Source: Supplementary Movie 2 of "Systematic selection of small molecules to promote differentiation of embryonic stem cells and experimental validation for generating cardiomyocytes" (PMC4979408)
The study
The authors use gene expression data and computational target prediction to choose small molecules that might steer embryonic stem cells toward heart muscle cells. They test four (Butyrate, Famotidine, Prilocaine, Bethanechol) on mouse embryonic stem cells (line RB20, from C57BL/6). Cells are grown as embryoid bodies (EBs) in hanging drops for two days, then in suspension to day 7, then plated on gelatin-coated wells until about day 13–15.

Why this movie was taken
It belongs to a set of four movies used to compare by eye the appearance of plated EBs with and without compound, given from day 2 to 7. It is a single panel that looks like plain transmitted light; no fluorescent marker is described. The caption does not say which compound or control this is, and nothing is printed in the frames, so the treatment is unsure. The exact day, frame interval, playback speed and scale are not given. No structures are labelled.

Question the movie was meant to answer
How far do cells extend around the plated EB, and is there any contraction during the recording; if so, where, how strong and how regular?

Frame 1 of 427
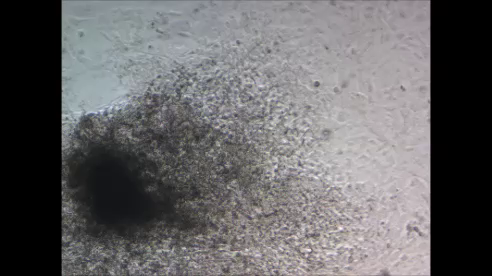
This embryoid body has settled on gelatin and spread into a layered colony. Its core is still so many cells thick that almost no light passes through it. Around it lies a broad apron of crowded, piled-up cells, which thins on the side away from the core into a sparse sheet of flat, spread cells. Cells have therefore left the aggregate, divided or both, and the outermost extend to the limit of the field. The outgrowth is uneven: on one flank the dense tissue ends abruptly beside a nearly cell-free patch. The scattered small round bodies are probably dead or loosely attached cells.

In embryoid bodies generally, signals between germ-layer-like tissues turn some mesoderm into cardiomyocytes. Immature cardiomyocytes depolarise spontaneously; calcium entry and release drive their sarcomeres, and gap junctions spread the excitation, so a patch twitches together and pulls on its neighbours. Such patches often lie in the thick tissue around the core.

The study asks whether small molecules favour this fate, but the treatment here is unknown. Morphology alone cannot identify cardiomyocytes in this unlabelled culture, and one frame cannot show beating. The test is whether tissue repeatedly shortens and relaxes, while the surrounding flat cells stay put.

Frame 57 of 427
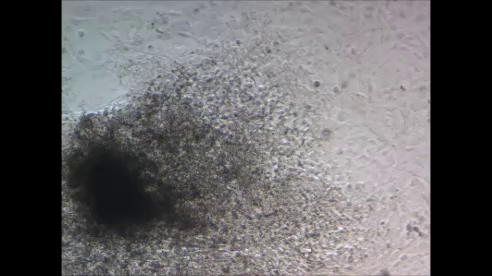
The embryoid body is beating. Three separate parts of its translucent tissue shorten and relax over and over while the flat outer cells stay still, which is what cardiomyocytes would produce. The far-flank patch, bordering the core opposite the nearly cell-free patch, moves most and beats about every ten frames, sliding along the core's rim by roughly a tenth of a small round cell's diameter. The margin patch, between the core's shoulder and the tissue edge, and the apron patch, on the core's open side, move about half as far and beat about every fourteen frames.

Such small movements are easily lost in compression flicker, but flicker would not repeat at the same places with a steady rhythm and direction. The outermost cells and most of the apron hold their positions, so they are passive here, and the outgrowth does not measurably advance. Spontaneous pacemaking must therefore already work in at least two places, since the rhythms differ.

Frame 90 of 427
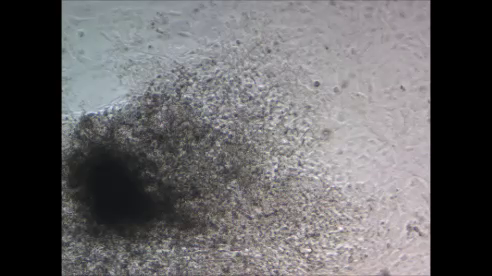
All three patches of the embryoid body keep beating. The far-flank patch shortens four times in this interval, near frames 59, 69, 79 and 88. The margin patch, at frames 57, 70 and 86, pulls toward the core and away from the nearly cell-free patch, and the apron patch follows at frames 61 and 75.

The apron patch starts some four or five frames after the margin patch each time, so the two share a rhythm. Excitation probably passes from one to the other through gap junctions along the strip of tissue between them, although a hidden common pacemaker could also drive both. The far-flank patch does not keep step with either, so it probably has its own pacemaker and no effective electrical link to them. The lobes on the core's shoulder farthest from these patches, and the flat outer cells, stay still, so this is local shortening rather than drift of the whole colony.

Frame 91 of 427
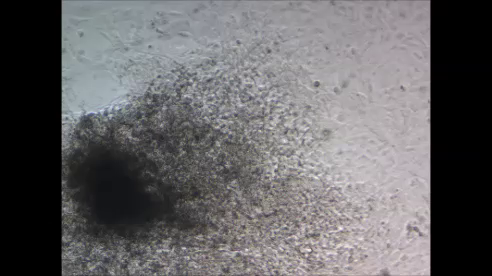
The embryoid body is caught between beats in two of its patches. The far-flank and margin patches have just relaxed from the contractions they began a few frames earlier, while the apron patch is probably starting its turn, as it usually follows the margin patch by several frames.

This single step cannot itself show a beat. The grain changes everywhere at once, including among cells far from the core, which is a compression refresh rather than shortening, and any movement of the apron patch across it is no clearer than that change. A contraction here takes several frames to rise and fall, and the picture itself renews only about every second frame, so the rhythm has to be read from longer stretches.

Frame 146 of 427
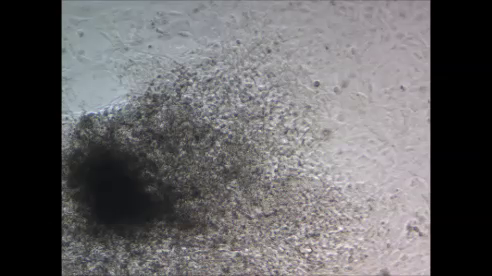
The embryoid body beats steadily at two different rates. The far-flank patch contracts six times, about every ten frames. The margin and apron patches contract four times each, about every fourteen frames, and the apron patch starts two to five frames later every time.

That one-to-one pairing at a nearly constant lag fits excitation spreading from the margin patch to the apron patch, probably through a narrow bridge of coupled cells beside the core. The tissue on the core's edge between them is also tugged toward the margin patch as that patch shortens, and then outward as the apron patch answers. The tug shows mechanical coupling as well, but it comes without the lag, so pulling alone does not readily explain the delay. The far-flank beats drift in and out of step with the other two, so the core and the passive tissue around it probably separate two pacemakers. The flat outer cells do not move.

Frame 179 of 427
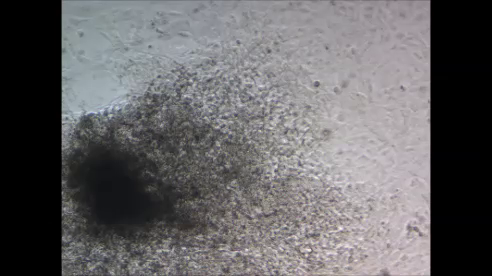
The three patches of the embryoid body go on beating, and at frames 177 to 179 they act in sequence, with the far-flank and margin patches shortening together by chance and the apron patch following. Earlier, between about frames 155 and 161, every patch seems to beat early, and two far-flank contractions fall only four frames apart.

This is probably not a premature heartbeat. All three patches, including the far-flank one that otherwise runs independently, jump ahead by the same seven or so frames, which fits a short gap in the recording. A true premature beat should begin at one pacemaker and reach only the cells coupled to it. Apart from that jump, both rhythms keep their earlier periods, so the pacemakers appear stable. Between beats the tissue returns to about the same resting position, so passive tension from non-muscle actomyosin and matrix, added to the relaxation of the sarcomeres, restores it each time.

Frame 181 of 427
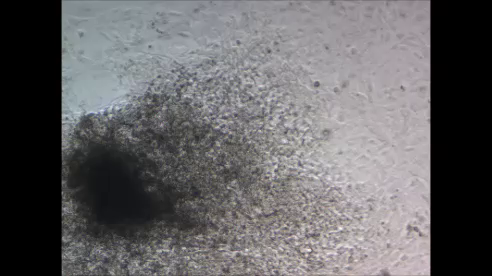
Different parts of the embryoid body are in opposite phases of the beat. The far-flank patch is relaxing from a contraction begun a few frames before, with its cells sliding back along the core's rim, and the margin patch is also releasing. The apron patch has just shortened and is still drawn in.

The grain of the thick tissue changes over the whole field at the same time, as a compression refresh would do, so only the far-flank movement clearly exceeds that disturbance. The cells of the wider apron and the flat cells beyond it can be matched one to one without displacement. That contrast between moving patches and still surroundings is consistent with small groups of coupled cardiomyocytes embedded in mostly non-contractile tissue.

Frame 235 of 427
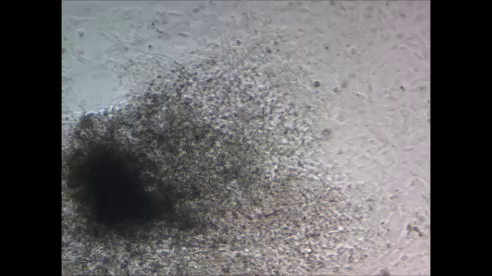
The embryoid body keeps its two rhythms as the recording passes halfway. The far-flank patch contracts five times, near frames 185, 197, 206, 217 and 226. The margin patch contracts at about frames 190, 204, 217 and 232, and the apron patch answers each one three to five frames later.

The stable periods and the constant lag mean that pacemaking, calcium cycling and sarcomeres probably all work in these patches, and that the margin and apron patches stay coupled beat after beat. Most of the wide apron and the flat outer cells contribute no movement. The broad outgrowth is therefore no measure of cardiac differentiation, because many non-cardiac cell types also spread from plated embryoid bodies. The contractile cells occupy only a modest part of the visible tissue, all of it close to the core.

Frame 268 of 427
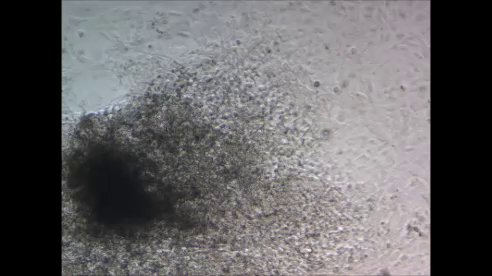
The far-flank patch of the embryoid body misses a beat. It contracts near frames 237 and 243, then rests until about frame 262, close to twice its usual interval of ten frames. The margin patch, at frames 243 and 259, and the apron patch, at frames 250 and 263, keep beating through that rest, so the pause is local and the recording has not simply frozen.

The next far-flank contraction falls close to where its old rhythm would have placed it. That suggests its pacemaker kept firing and one impulse failed to reach or trigger the visible tissue, as happens where coupling is marginal. A pacemaker that briefly stopped, or a twitch too small to resolve, could also explain it. Slight unevenness in the picture timing around frame 243 makes the exact intervals uncertain by a few frames. The pale gaps on the core's edge next to the apron patch are dragged to and fro by the other two patches, so this tissue is under active strain.

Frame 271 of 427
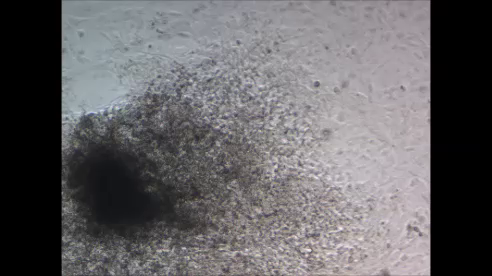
The embryoid body is between beats over these three frames. The far-flank, margin and apron patches have all relaxed from the contractions they made just before, so none of the three is shortening. The small arched cluster in the apron and the flat cells beyond it also stay in place.

The grain sharpens both near the core and far out in the apron, as a compression refresh would do, and no group of cells is drawn together. A shared rest like this arises here because two independent rhythms happen to be in their relaxed phase at once. It says nothing against contractile tissue, since each patch spends more of its cycle relaxed than shortened.

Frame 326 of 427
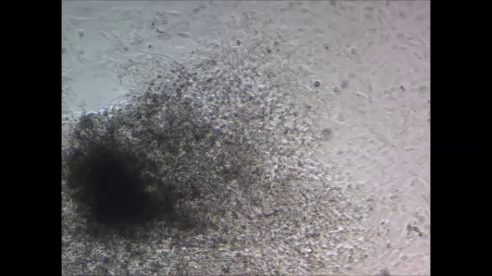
The embryoid body beats in all three patches again. The far-flank patch makes six contractions about ten frames apart, so its rhythm is regular after the missed beat. The margin patch contracts near frames 272, 288, 301 and 315, and the apron patch follows each time by about four to seven frames.

The tissue margin facing the nearly cell-free patch is informative, because few neighbours there can resist a pull from inside. Next to the margin patch the edge is drawn inward, toward the core, and springs back with each beat, by about a twentieth of a small round cell's diameter. The force is therefore real but slight, or much of it is spent on deforming passive tissue. Farther along the same margin the lobes do not move, so the contractile cells are confined to one stretch of it. Cells deep in the opaque core remain untested.

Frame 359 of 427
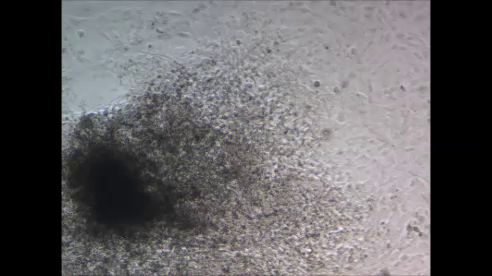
The embryoid body keeps beating at its two rates. The far-flank patch contracts four times, near frames 330, 339, 348 and 357. The margin patch contracts at about frames 330, 343 and 357, and the apron patch two or three frames after each. The pale gaps on the core's flank beside the apron patch shift with these beats, while the lobes on its opposite shoulder and the flat outer cells stay still.

The colony's age is not given. In other mouse embryoid bodies, beating areas have been counted from about day 8 [PMC4927095], so sustained beating here suggests that cardiomyocytes have passed the stage of assembling working sarcomeres and calcium handling. Embryoid bodies vary within a culture and beat spontaneously without added compounds, so one beating colony cannot reveal its treatment or show that a compound worked.

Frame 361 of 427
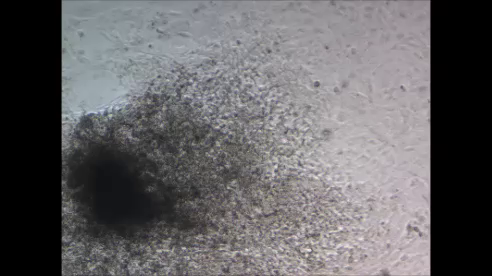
The embryoid body's patches hand over within one beat cycle. The far-flank patch, shortened at the start of this step, is sliding back as it relaxes, and the margin patch is releasing too, while the apron patch goes on shortening just behind the margin patch's beat.

In the mid-apron the picture changes in tint and grain over a broad area, but the small arched cluster, the bright spots and the lone round cell beyond the apron's edge keep their positions. That change is a compression refresh, because shortening would have to move cells. The far-flank and apron movements are larger than this disturbance and run in the same directions as in earlier beats. With only two frames, this step shows a phase of the beat and not its rhythm.

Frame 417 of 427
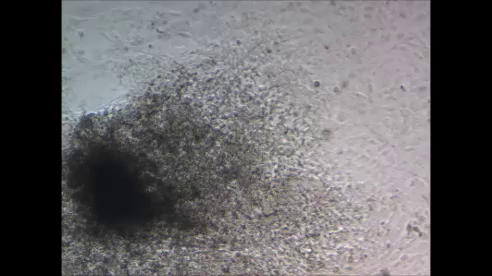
The embryoid body beats on, with six far-flank contractions about ten frames apart. The margin patch contracts near frames 370, 383, 397 and 410, and the apron patch answers each one about four frames later. The small arched cluster and the flat outer cells do not shift.

For the movie's question, this colony combines a wide outgrowth with weak but fairly regular beating in three places close to the core. These outcomes depend on different machinery: cells spread by adhesion, crawling and division, whereas beating needs sarcomeres, calcium cycling and spontaneous electrical activity. The movement reaches only about a tenth of a small round cell's diameter at its strongest, so the contractile groups are probably small, immature or loaded by the passive tissue around them. Troponin staining would identify the cells, and calcium imaging would show whether excitation truly travels from the margin patch to the apron patch.

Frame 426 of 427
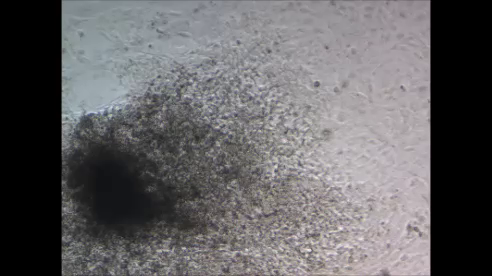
The embryoid body ends the recording still beating. The far-flank and apron patches relax from the contractions they had begun before this stretch. The margin patch then shortens from about frame 423, and the far-flank patch contracts again at frame 426, twelve frames after its last beat began. The apron patch has not yet answered when the stretch ends, as expected from its lag.

The pale gaps on the core's edge shift slightly toward the margin patch as it shortens, so that patch pulls on tissue beyond itself. The lobes on the core's shoulder and the flat outer cells stay in place. The beats are as large and about as regular as those at the start, so the contractile cells show no sign of tiring over this short recording.

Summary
A plated embryoid body is a mixed tissue. Cells leave the aggregate by adhesion, crawling and division, while signals between its developing lineages can turn some mesoderm into cardiomyocytes. Those cells beat when pacemaking, calcium cycling and sarcomeres work together, and gap junctions spread the excitation.

At frame 1, this colony already had an opaque core, a broad apron of piled-up cells and a sparse sheet of flat cells reaching the limit of the field. It did not measurably spread further, so the recording is probably too short to capture crawling or division. From the first frames to the last, three patches near the core beat. The far-flank patch, opposite the nearly cell-free patch, contracted about every ten frames. The margin patch, beside the cell-free patch, and the apron patch, on the core's open side, contracted about every fourteen frames, with the apron patch starting about four frames after the margin patch. The far-flank patch missed one beat around frame 255. A jump shared by all three patches near frame 157 is most likely a gap in the recording. The flat outer cells and most of the apron stayed still. No clock is given; at ordinary video rate, the movie would last roughly 14–18 seconds.

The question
Cells extend in a dense, uneven apron, then as scattered flat cells to the edge of the field, as frame 1 already shows. The full reach is unmeasured because there is no scale and the colony runs out of view. There is contraction, in three patches close to the core. It is weak: tissue moves by about a tenth of a small round cell's diameter in the far-flank patch and about half that in the other two. It is fairly regular, with some 44 far-flank beats and about 31 margin beats in 427 frames. If playback were 30 frames a second, these would be about three and two beats a second, faster than the roughly 50 a minute reported for wild-type mouse embryoid bodies at days 11–12 [PMC5744947]; the true rate is unknown because the playback speed is. The opaque core's interior cannot be tested. The three companion movies also show rhythmic contraction, but without the treatment, age or matched colonies, no compound effect can be judged.

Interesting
First, one colony carries two rhythms. The margin and apron patches pair beat for beat at a nearly fixed lag, so excitation probably passes between them, or a hidden pacemaker drives both. The far-flank patch drifts against them, and when it missed a beat they did not; its next beat fell near the expected time, as if its pacemaker fired but one impulse failed to get through. The rhythms are clear; the wiring is a guess. Calcium imaging, connexin 43 staining and cutting the bridge between the coupled patches would test it.

Second, dense tissue ends abruptly beside the nearly cell-free patch, and one stretch of that edge is drawn inward at each beat. Resting actomyosin tension, repeated cardiac pulling or poor gelatin there could hold cells back. The movement is seen; its role in the asymmetry is a guess. Blocking contraction for days, actin and phospho-myosin staining and patterned gelatin would separate these explanations.

Third, the outer cells are flat and separate, while apron cells stay crowded, and the core stays opaque. The outer cells may have undergone an epithelial-to-mesenchymal transition, or may be endoderm or fibroblast-like cells, and the core's centre may be short of oxygen. I am confident of the differences in packing and thickness, but not of these causes. Staining for E-cadherin, vimentin and lineage markers, and sections stained for a hypoxia probe and troponin, would test them and reveal hidden cardiomyocytes.

